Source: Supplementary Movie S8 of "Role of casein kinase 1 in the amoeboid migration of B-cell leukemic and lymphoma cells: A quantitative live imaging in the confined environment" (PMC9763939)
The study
The authors confine human B-cell leukemia and lymphoma lines between a dish and an agarose gel, film them live, track their nuclei, and test chemokines, an adhesion molecule and inhibitors of the kinases CK1 and ROCK.

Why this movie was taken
It is one of a set comparing untreated and inhibitor-treated cells. It shows HG-3 cells, a chronic lymphocytic leukemia line, treated with 10 µM PF670462, a CK1 inhibitor, for 30 minutes. No chemokine is mentioned. Single panel: grey is transmitted light, blue is Hoechst 33342, marking nuclei. One frame every 10 s, 120 frames; the printed clock (min:s, although labelled "s") runs from 00:00 to 19:50. Scale bar 50 µm.

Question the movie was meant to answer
How do confined HG-3 cells behave with the CK1 inhibitor present, in shape, movement and the paths they take?

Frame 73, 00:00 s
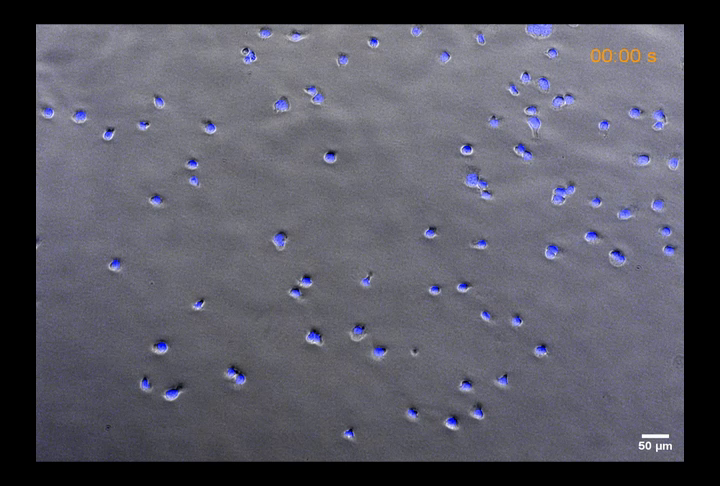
These are HG-3 cells, a human chronic lymphocytic leukemia B-cell line, squeezed between a dish and an agarose gel. Confined lymphoid cells typically crawl in an amoeboid way: actin polymerization or pressure-driven blebs push out the front, while actomyosin, activated partly through ROCK, squeezes the rear and helps bring the nucleus, the bulkiest organelle, forward. Weak, transient adhesion can suffice because the confining surfaces provide friction. CK1δ/ε, the main targets of PF670462, act in noncanonical Wnt signaling, for instance by phosphorylating Dishevelled. In other work, PF670462 blocked chemokine-driven migration of CLL cells and was reported to block their polarization (PMC7730698); in another CLL line it removed the rear accumulation of the planar-polarity protein VANGL2 (PMC4314808). The experiment asks whether cells can still polarize, move and hold a direction after 30 minutes in the drug. With no chemokine mentioned, any movement is probably spontaneous.

At the start, the cells are mostly single, with some pairs and small clusters. Many are compact, and the Hoechst-stained nucleus fills most of the body, leaving a thin rim of cytoplasm. Others are asymmetric: one has a narrow process beside its nucleus, probably a tail, and another spreads a broad cytoplasmic apron to one side. CK1 inhibition has therefore not abolished shape asymmetry, though one frame cannot show whether these cells are moving or which end leads.

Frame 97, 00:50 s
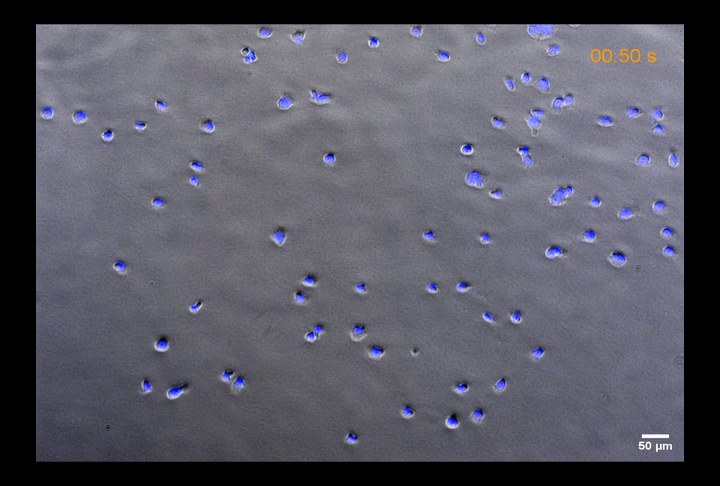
The confined HG-3 cells are migrating despite CK1 inhibition, but only a minority: of about 80 nuclei, roughly a dozen shift 10 µm or more in these 50 s, and a typical one moves about 5 µm. The cell with the narrow process near mid-field pulls it in within about 20 s while its nucleus moves the opposite way, so the process was indeed a tail. The cell ends compact, roughly 15 µm from its start. Actomyosin contraction at the rear, probably ROCK-dependent, would explain both the retraction and the nucleus travelling with the body.

A small cell slides about 20 µm out of a cluster on the right. A tight pair in the lower centre opens until its nuclei lie about 20 µm apart, although the two bodies still touch, probably neighbours starting to lose contact. Movers head in different directions, which argues against bulk drift and suggests spontaneous, individually set polarity.

Several round cells barely move, and the cell with the broad apron keeps it without advancing, so asymmetry alone does not produce travel. Whether the drug slows cells cannot be judged without the untreated movie.

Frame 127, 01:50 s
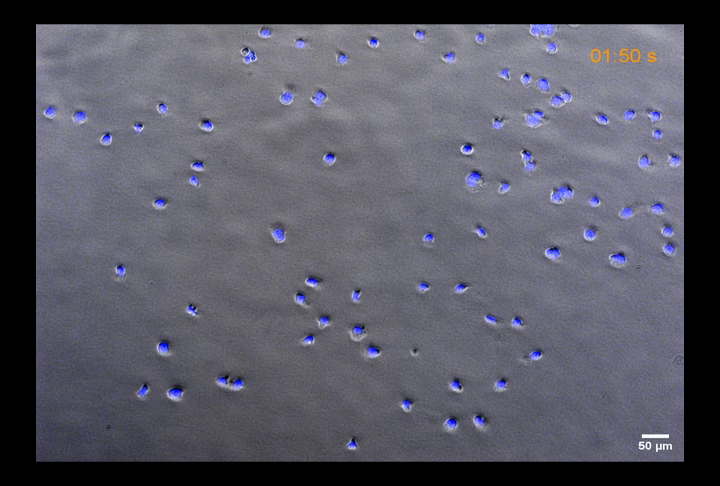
The drug-treated HG-3 cells keep reshaping and crawling, and a contact between two of them now breaks. The lower-centre pair, still joined at 00:50, parts within about 30 s in opposite directions, the upper cell going about 20 µm and the lower one less. The upper cell trails a narrow process toward its former partner and then shortens it, as expected if the rear detaches and contracts. Weak adhesion between the cells would explain such easy parting.

At upper centre the reverse happens: two nuclei that were side by side in separate bodies draw together until they overlap, probably because a small cell slides over or under its larger neighbour.

In mid-field, one cell travels about 15-20 µm while its nucleus narrows along the path, probably because cortical tension squeezes it as the cell lengthens. Other movers cover 15-20 µm in this minute, in different directions.

Not every retraction drives travel: the lower-left cell withdraws its long process, yet its nucleus barely shifts. The apron-bearing cell also stays put, so contractility persists, but net motion probably also needs coordinated protrusion and grip.

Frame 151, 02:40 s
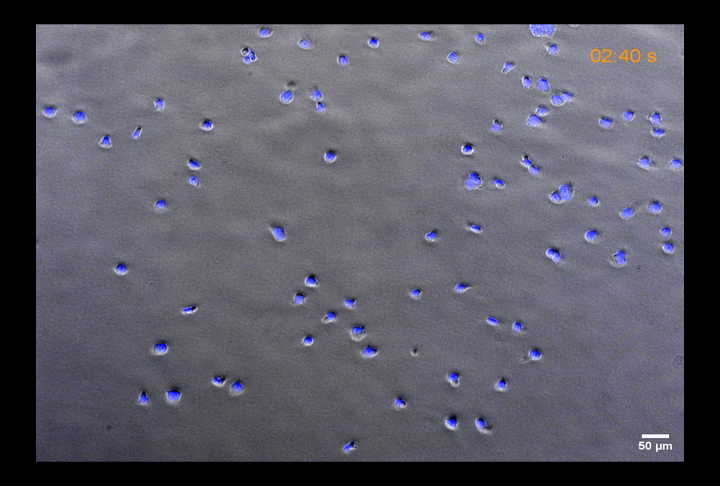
The CK1-inhibited HG-3 cells still migrate, and contacts keep loosening. At upper centre, a small cell emerges from about 02:20 on the far side of the larger one, so by 02:40 two nuclei that had overlapped lie about 20 µm apart. This is not a division: the two nuclei were already separate at the start and overlapped only when the cells met. One cell has therefore passed over, under or around the other in about two minutes, which fits weak adhesion plus active crawling. One partner also slides off a right-hand pair, and the lower-left pair opens a gap.

Near mid-field, one cell first shifts away from a short process, then veers sideways, covering about 18 µm in 50 s. The bend suggests its front was re-oriented, probably as protrusion and cortical contractility rebalanced. A neighbour covers a similar distance, while other nuclei elongate with their cells, showing that the nucleus still deforms under confinement.

The apron-bearing cell again stays put, as does a cell that keeps its narrow process, so these asymmetric shapes are stable without producing travel. Whether such stalling reflects the drug needs the untreated comparison.

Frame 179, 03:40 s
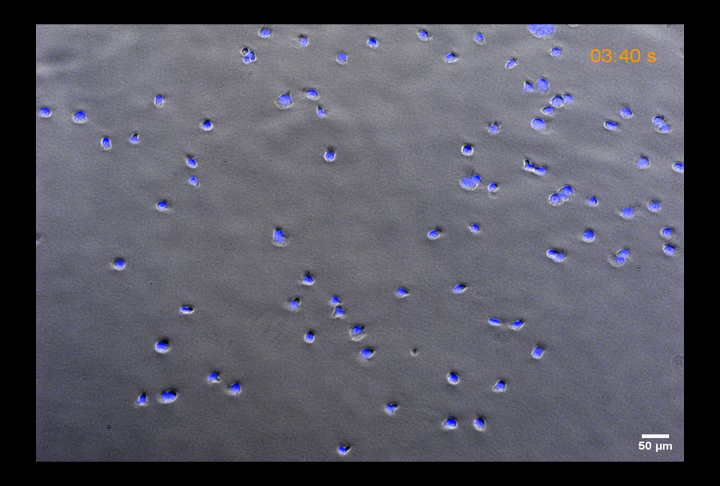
The CK1-inhibited HG-3 cells now make contacts as well as break them. In the mid-field group, two cells crawl toward each other at a fairly steady pace, one covering roughly 25 µm and the other nearly 20 µm, and meet by about 03:20. Neither stalls on contact, so their fronts apparently keep working. Chance crossing of paths is enough to explain the meeting. On the right, another two cells also close up.

One isolated cell nearby keeps a nearly straight heading for the whole minute, covering about 24 µm, so at least some cells sustain polarity with the drug present.

Two lower-right cells withdraw their narrow processes and become compact, but their nuclei shift only a few micrometres. Between them and the mid-field group, another cell's nucleus lengthens into a cytoplasmic lobe, then rounds up again with little net travel. Cortical contraction probably drives these shape changes, but without sustained protrusion or grip they do not carry the cell away. The apron-bearing cell still does not advance.

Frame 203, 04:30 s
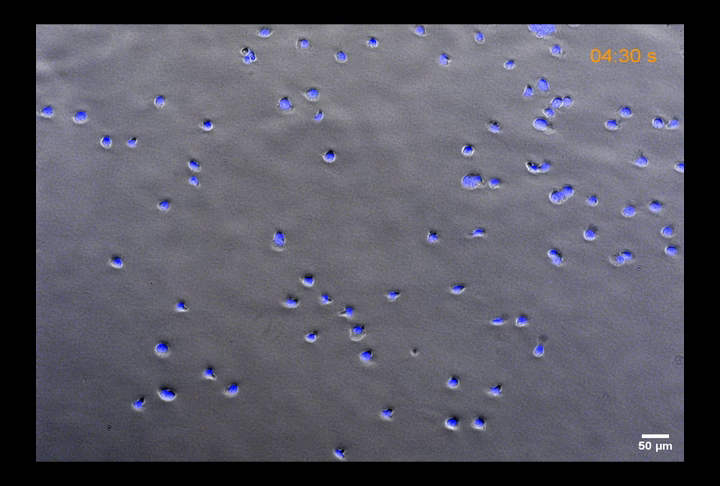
Contacts between the CK1-inhibited HG-3 cells prove brief, and cells leave them still motile. The mid-field pair that met by about 03:20 begins to separate within 20 s of the last note, and its members crawl apart, each covering roughly 15-18 µm. The right-hand cell trails a narrow process on its former partner's side, consistent with a rear still being dragged or detached. Touching therefore neither glued nor arrested them; weak adhesion, perhaps with contact shifting where each cell protrudes, could explain the parting. A pair near the upper right edge also opens, mainly because one partner moves away.

At lower right, a compact cell becomes teardrop-shaped over about 30 s, its nucleus tapering toward a growing narrow extension but barely advancing. This could be a tentative front or a tail; only later movement will tell. Another isolated cell travels about 18 µm with a process behind it, whereas the apron-bearing cell still stays put, so motility remains uneven across the population.

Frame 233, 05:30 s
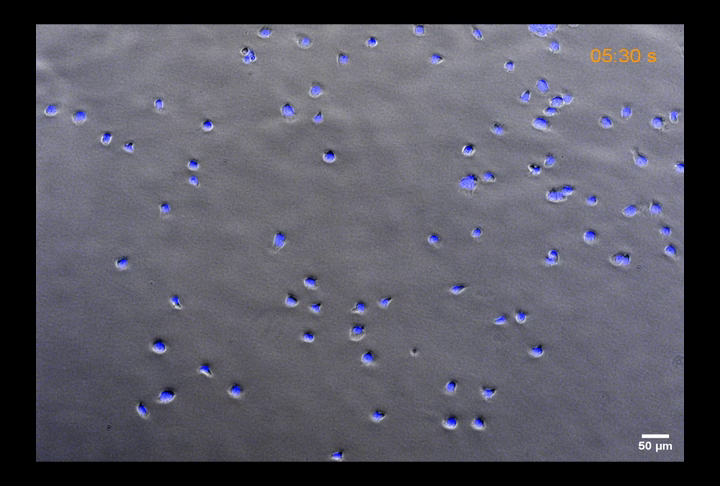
The CK1-inhibited HG-3 cells can sustain a polarized crawl after losing contact. The two mid-field cells that parted keep separating, and their nuclei go from roughly 50 to 80 µm apart. The right-hand cell covers about 20 µm with its narrow process still behind it, which confirms a tail carried along rather than a last tether to its partner. It now heads toward another cell that lengthens, curves and travels nearly 20 µm in the opposite sense, again with its process behind. Approaches and partings in different directions still fit spontaneous steering.

The lower-right teardrop cell resolves the earlier uncertainty: its extension shortens and is gone by about 05:20, and its nucleus rounds up almost in place. The extension was therefore neither a productive front nor the tail of a moving cell; perhaps it lacked grip or was overcome by cortical contraction. A right-hand pair also loosens as mainly one partner moves off, while the apron-bearing cell remains stationary.

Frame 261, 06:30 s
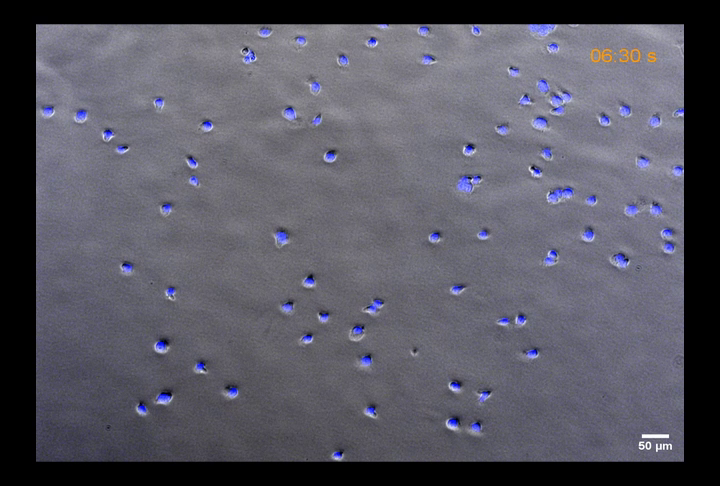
The CK1-inhibited HG-3 cells now complete the approach set up in the last note. The left-hand cell of the mid-field pair crawls about 20 µm with its process still trailing and its body stretched. The other covers about 14 µm, and they touch by about 06:10. By 06:30 their nuclei lie almost side by side, probably because the left-hand cell is sliding along its neighbour. It has kept roughly one heading since leaving its earlier partner about two and a half minutes ago, so polarity can outlast a contact with CK1 inhibited.

That former partner is less persistent: after separating, it turns and travels about 20 µm obliquely back, showing that the front can be re-sited without a visible collision.

On the right, the small cell that slid out of a cluster in the first minute has turned round: it crawls over 20 µm back and touches the cluster's edge again. Leaving a neighbour therefore does not fix the later course; chance or attraction could equally explain the return. At lower right, a cell's nucleus elongates as its body moves only about 12 µm. The apron-bearing cell remains in place.

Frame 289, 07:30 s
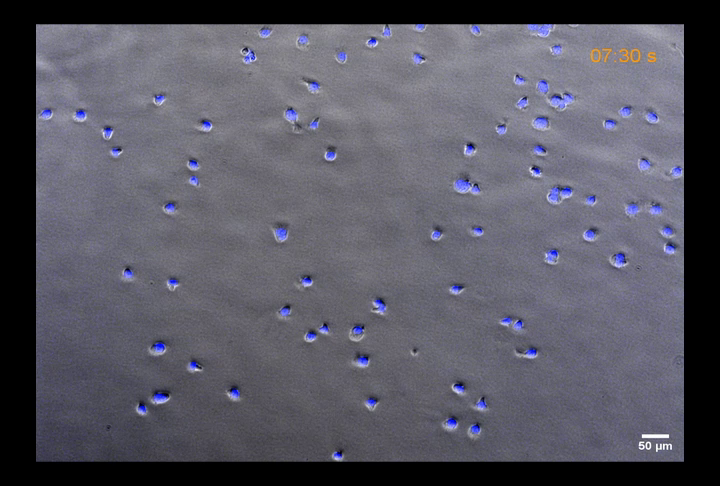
The CK1-inhibited HG-3 cells keep crawling while in contact, so touching does not fix their position. In the mid-field pair, the left-hand cell slides about 15 µm along its neighbour, whose nucleus hardly moves, and the nuclei come to lie one below the other. This supports the sliding proposed earlier, and they have not parted after more than a minute, so not every contact is brief. The small cell that reached the cluster likewise travels about 17 µm around its margin, probably because weak adhesion lets it slip without detaching.

Nearby, a new approach develops: one cell covers about 22 µm and another under 10 µm, bringing their nuclei from about 50 to 30 µm apart. A left-side cell advances about 20 µm away from its short process, as expected for a trailing tail.

At lower right, by contrast, a cell draws out a process roughly 20 µm long while its nucleus barely shifts. It may be a tentative front or an anchored tail. The apron-bearing cell remains stalled.

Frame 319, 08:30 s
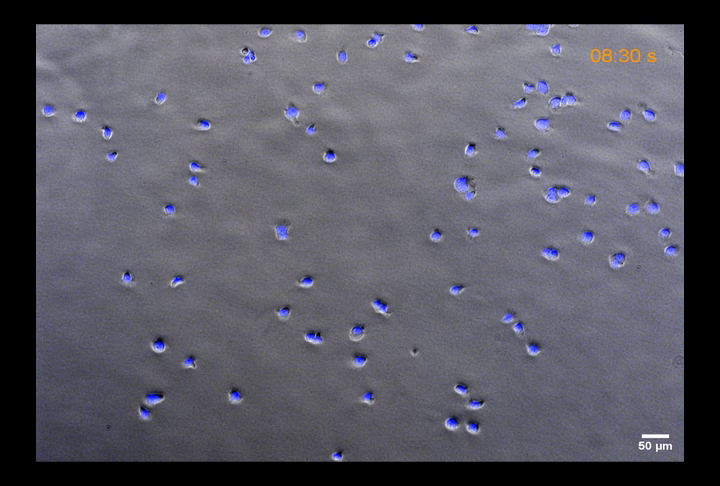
The CK1-inhibited HG-3 cells now complete the approach described last time. In the lower centre, the cell that had been closing in touches its neighbour by about 07:50, then slips round its side while the neighbour's nucleus barely moves. The arriving nucleus travels about 20 µm, so this cell keeps crawling after touching. The small cell at the right-hand cluster also continues about 17 µm around the margin without detaching.

The mid-field pair now behaves differently: after its nuclear axis had swung about 120° since contact, sliding stops at about 08:00 and the two nuclei hold the same arrangement. Contact can therefore also go with a halt, either because adhesion holds the pair or because the moving cell lost its front.

The lower-right process is resolved: the cell withdraws it within about 30 s, and its nucleus shifts under 10 µm away. It was therefore not a productive front; it was more likely a briefly anchored tail, pulled in by cortical contraction.

A left-side cell, whose process had trailed behind it, now swings that axis sideways with little net travel, and its nucleus elongates obliquely, probably as the front is re-sited. The apron-bearing cell remains stalled.

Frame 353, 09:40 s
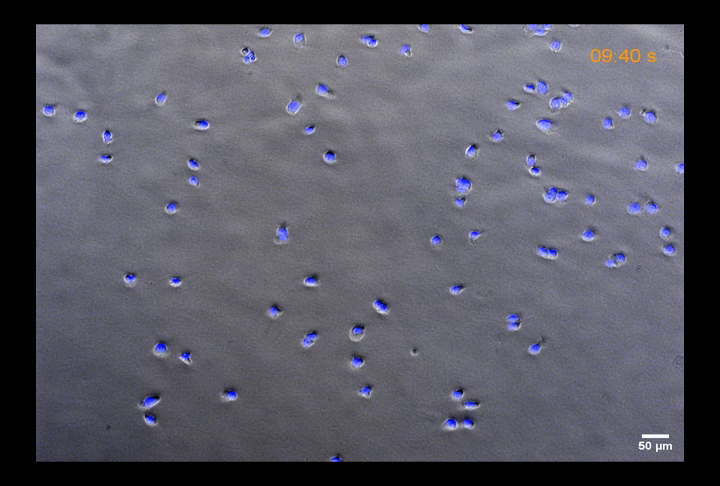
The CK1-inhibited HG-3 cells show two opposite outcomes of contact. In the lower centre, the touching pair swivels through about 110°: its nuclei go from side by side to one above the other by about 09:10, then to oblique. The neighbour's nucleus stays nearly fixed, so the recently arrived cell is crawling around it. The mid-field pair, by contrast, keeps exactly the same arrangement all minute, so touching cells can also hold each other or stop.

Further up, a small cell moves about 20 µm around a large one, and their nuclei now stand clear of each other. On the right, two overlapped nuclei draw apart gradually, from about 11 to 17 µm, still within one joint outline, probably one cell sliding from beside or over the other. Two cells at lower right instead close up, their nuclei going from about 25 to 13 µm apart.

One mid-field cell extends a process about 20 µm long, which has begun to shorten by 09:40, with hardly any nuclear displacement. It was thus another unproductive protrusion or a side tether. A lower-right cell is drawing out a process now, its role undecided. The apron-bearing cell remains stalled.

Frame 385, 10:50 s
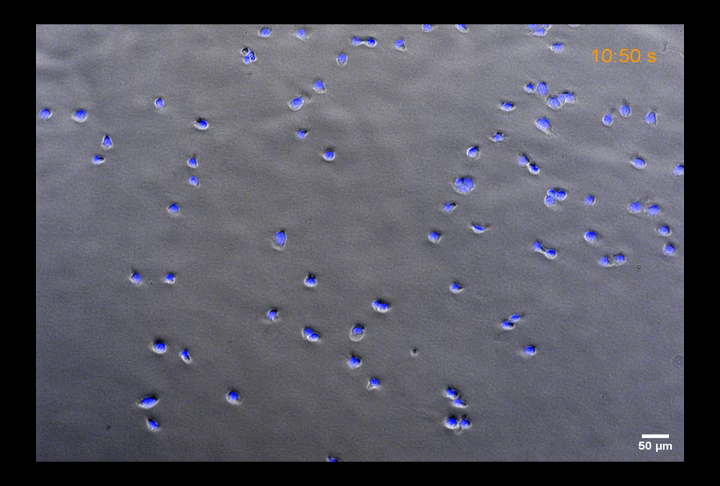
The CK1-inhibited HG-3 cells still crawl into and out of contact. The small cell that had slipped around a larger one in mid-field leaves it, its nucleus travelling about 20 µm. On the right, the two nuclei that had begun to separate go from about 17 to 27 µm apart as one cell moves off and the other stays, with a stretched strip of cell body still joining them: crawling is loading a contact that has not yet given way. At the upper edge, two closely apposed nuclei likewise go from about 15 to 28 µm apart, again because one cell moves, and the bodies remain joined. The lower-right pair whose nuclei had closed to about 13 µm reopens to about 20 µm as both nuclei elongate.

The lower-centre pair keeps swivelling in the same sense, through almost another right angle, so sustained contact can accompany continued crawling around a partner. The locked mid-field pair only starts to turn again near 10:40. Nearby, one cell advances about 20 µm with its narrow process behind, as expected for a tail.

The lower-right process left undecided is withdrawn early, and its nucleus shifts only about 10 µm away. It was not a productive front, and was more likely a side tether or tail. The apron-bearing cell remains stalled.

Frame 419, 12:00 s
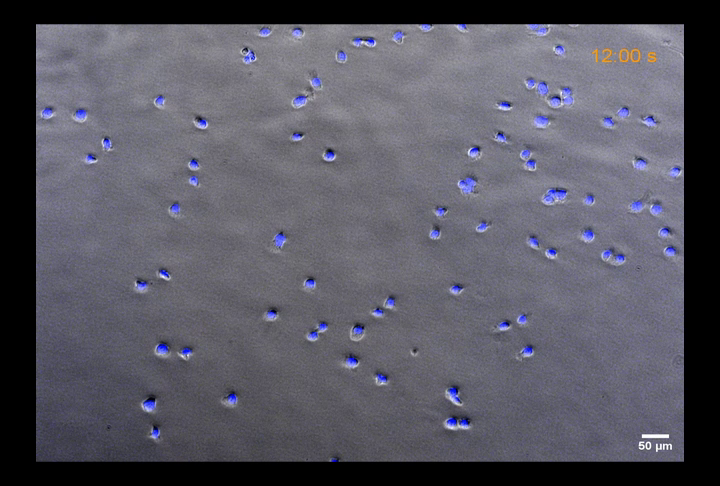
The CK1-inhibited HG-3 cells now end two close contacts in the lower centre, so cells can crawl around or stay beside a partner for minutes and still let go. In one pair the nuclear axis turns through a last right angle by 11:40, then the cells draw apart and their nuclei lie about 25 µm apart at 12:00. The cell that arrived at about 07:50 has by then circled its nearly stationary neighbour once, roughly 340° in one sense in under four minutes, and leaves on the side it came from. The other pair, locked until about 10:40, also turns, so that the cells have exchanged sides since meeting at 06:10; they then part along an oblique line to nearly 30 µm. Fronts that keep pushing along a weakly adhesive neighbour would explain both the circling and the escape. Two right-hand pairs also widen, from about 25 to 40 µm and from 20 to 35 µm.

Contact still forms elsewhere: two cells near the bottom close up, becoming hard to tell apart as separate bodies by 11:20. At lower left, an elongated cell rounds up with little nuclear travel, probably as its cortex contracts without a productive front. The apron-bearing cell remains stalled.

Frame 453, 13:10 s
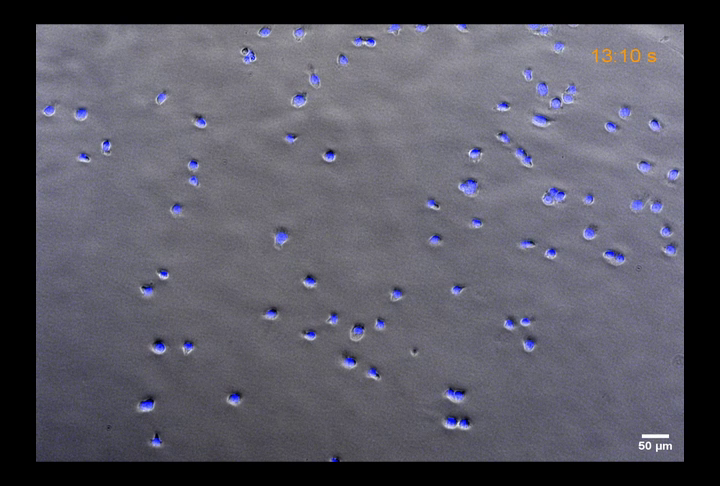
The CK1-inhibited HG-3 cells that let go of each other at the last note keep crawling apart, so separation reflects sustained movement rather than brief elastic recoil. In one lower-centre pair both cells travel about 20 µm in opposing directions, fairly steadily, and their nuclei go from about 30 to 60 µm apart. In the other, mainly one partner moves, opening the gap from about 25 to 50 µm. Each mover probably keeps its own front active after detachment.

The pair near the bottom that had become hard to resolve was never one body: by 13:10 its two nuclei lie side by side, probably because one cell has slid round the other while staying attached. On the right, a touching pair elongates with its nuclei drawn out along one line, as if cortical tension squeezes them. Nearby, the cell with a trailing process withdraws it and its nucleus shifts about 10 µm. The apron-bearing cell remains stalled beside these movers, so the drug-treated population stays uneven.

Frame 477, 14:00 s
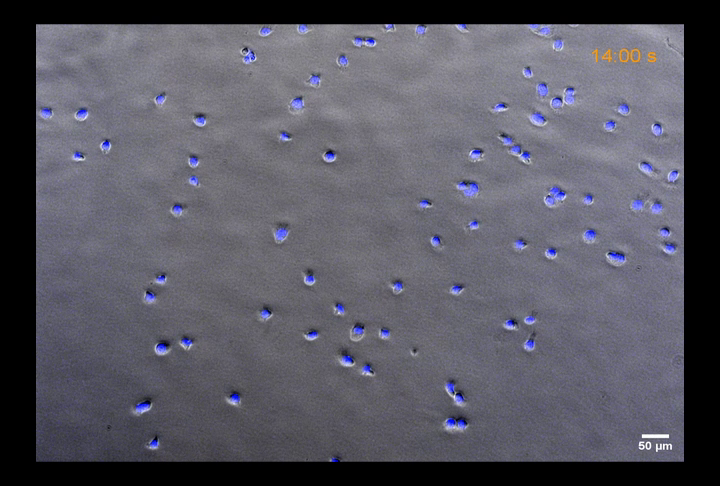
The CK1-inhibited HG-3 cells again pull out of tight contacts, and the clearest case is the pair near the bottom that had been side by side. Its axis swings oblique over about 30 s, then the upper-left cell lengthens and its nucleus narrows, widening the nuclear gap from about 15 to 27 µm while the bodies still touch. Crawling against a contact that has not yet released would explain the stretch. The pair just below hardly changes.

On the right, the elongated pair begins to open, one partner closing on a third cell, so it may be leaving one contact for another. A nucleus also emerges about 20 µm from a larger one it had overlapped, while another pair closes until its nuclei overlap.

In the lower centre, two cells each travel about 20 µm in opposing directions past the stalled apron-bearing cell, one trailing a short process. At lower right, a cell extends a narrow process with little nuclear travel, its role undecided.

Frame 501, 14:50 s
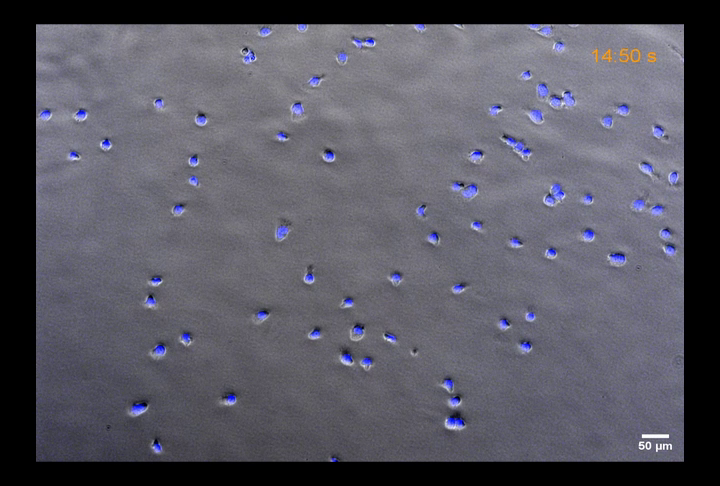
The CK1-inhibited HG-3 cells complete the separation that was under strain near the bottom. The upper cell keeps a narrow link to its partner until about 14:30, then shortens it, and by 14:50 the bodies stand clear with nuclei about 35 µm apart. The partner rounds up and shifts roughly 10 µm toward the pair below, whose own nuclei draw closer. Crawling probably loaded a weak contact until it gave way and the cortex recoiled.

On the right, the opening noted last time does not persist: all three cells close into a tight chain.

The undecided lower-right process is withdrawn by about 14:20, and its nucleus shifts under 10 µm away, so it was not a productive front. In mid-field, one nucleus bends into a crescent as its cell veers about 13 µm, probably deforming with the cortex during re-steering. In the lower centre, one cell covers about 20 µm past the still-stalled apron-bearing cell.

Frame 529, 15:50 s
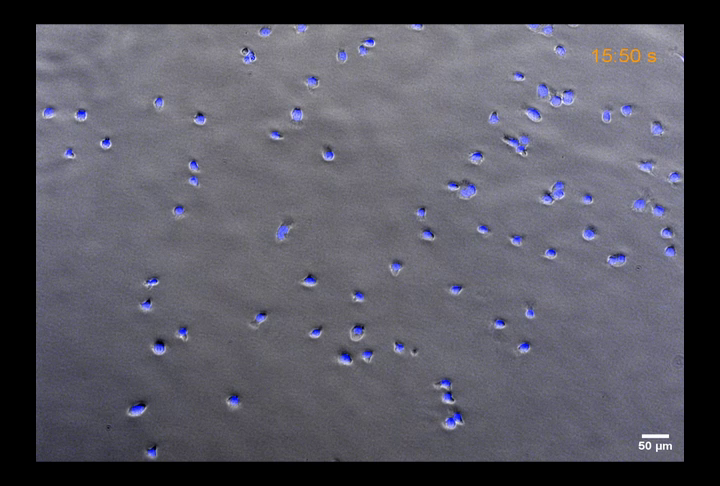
The CK1-inhibited HG-3 cells show that parting after contact need not be final. In the group near the bottom, the middle cell, which had shifted toward the pair below after losing its upper partner, now reverses and moves about 13 µm back, closing the nuclear gap from about 33 to 26 µm. The upper cell swings its process sideways and hardly advances, so the approach is mainly the middle cell's doing. Re-sited protrusion could explain the reversal; attraction cannot be excluded. The pair below swivels from side by side to oblique.

On the right, the three-cell chain folds into a compact cluster as one nucleus shifts out of line, probably by sliding along its neighbours.

In the lower centre, three cells each travel about 20-25 µm in different directions, two with processes behind. Just above and to their left, another cell withdraws its long process by 15:20 with only about 5 µm of nuclear movement, again uncoupling retraction from travel. The crescent nucleus rounds up, so its deformation was reversible. The apron-bearing cell remains stalled.

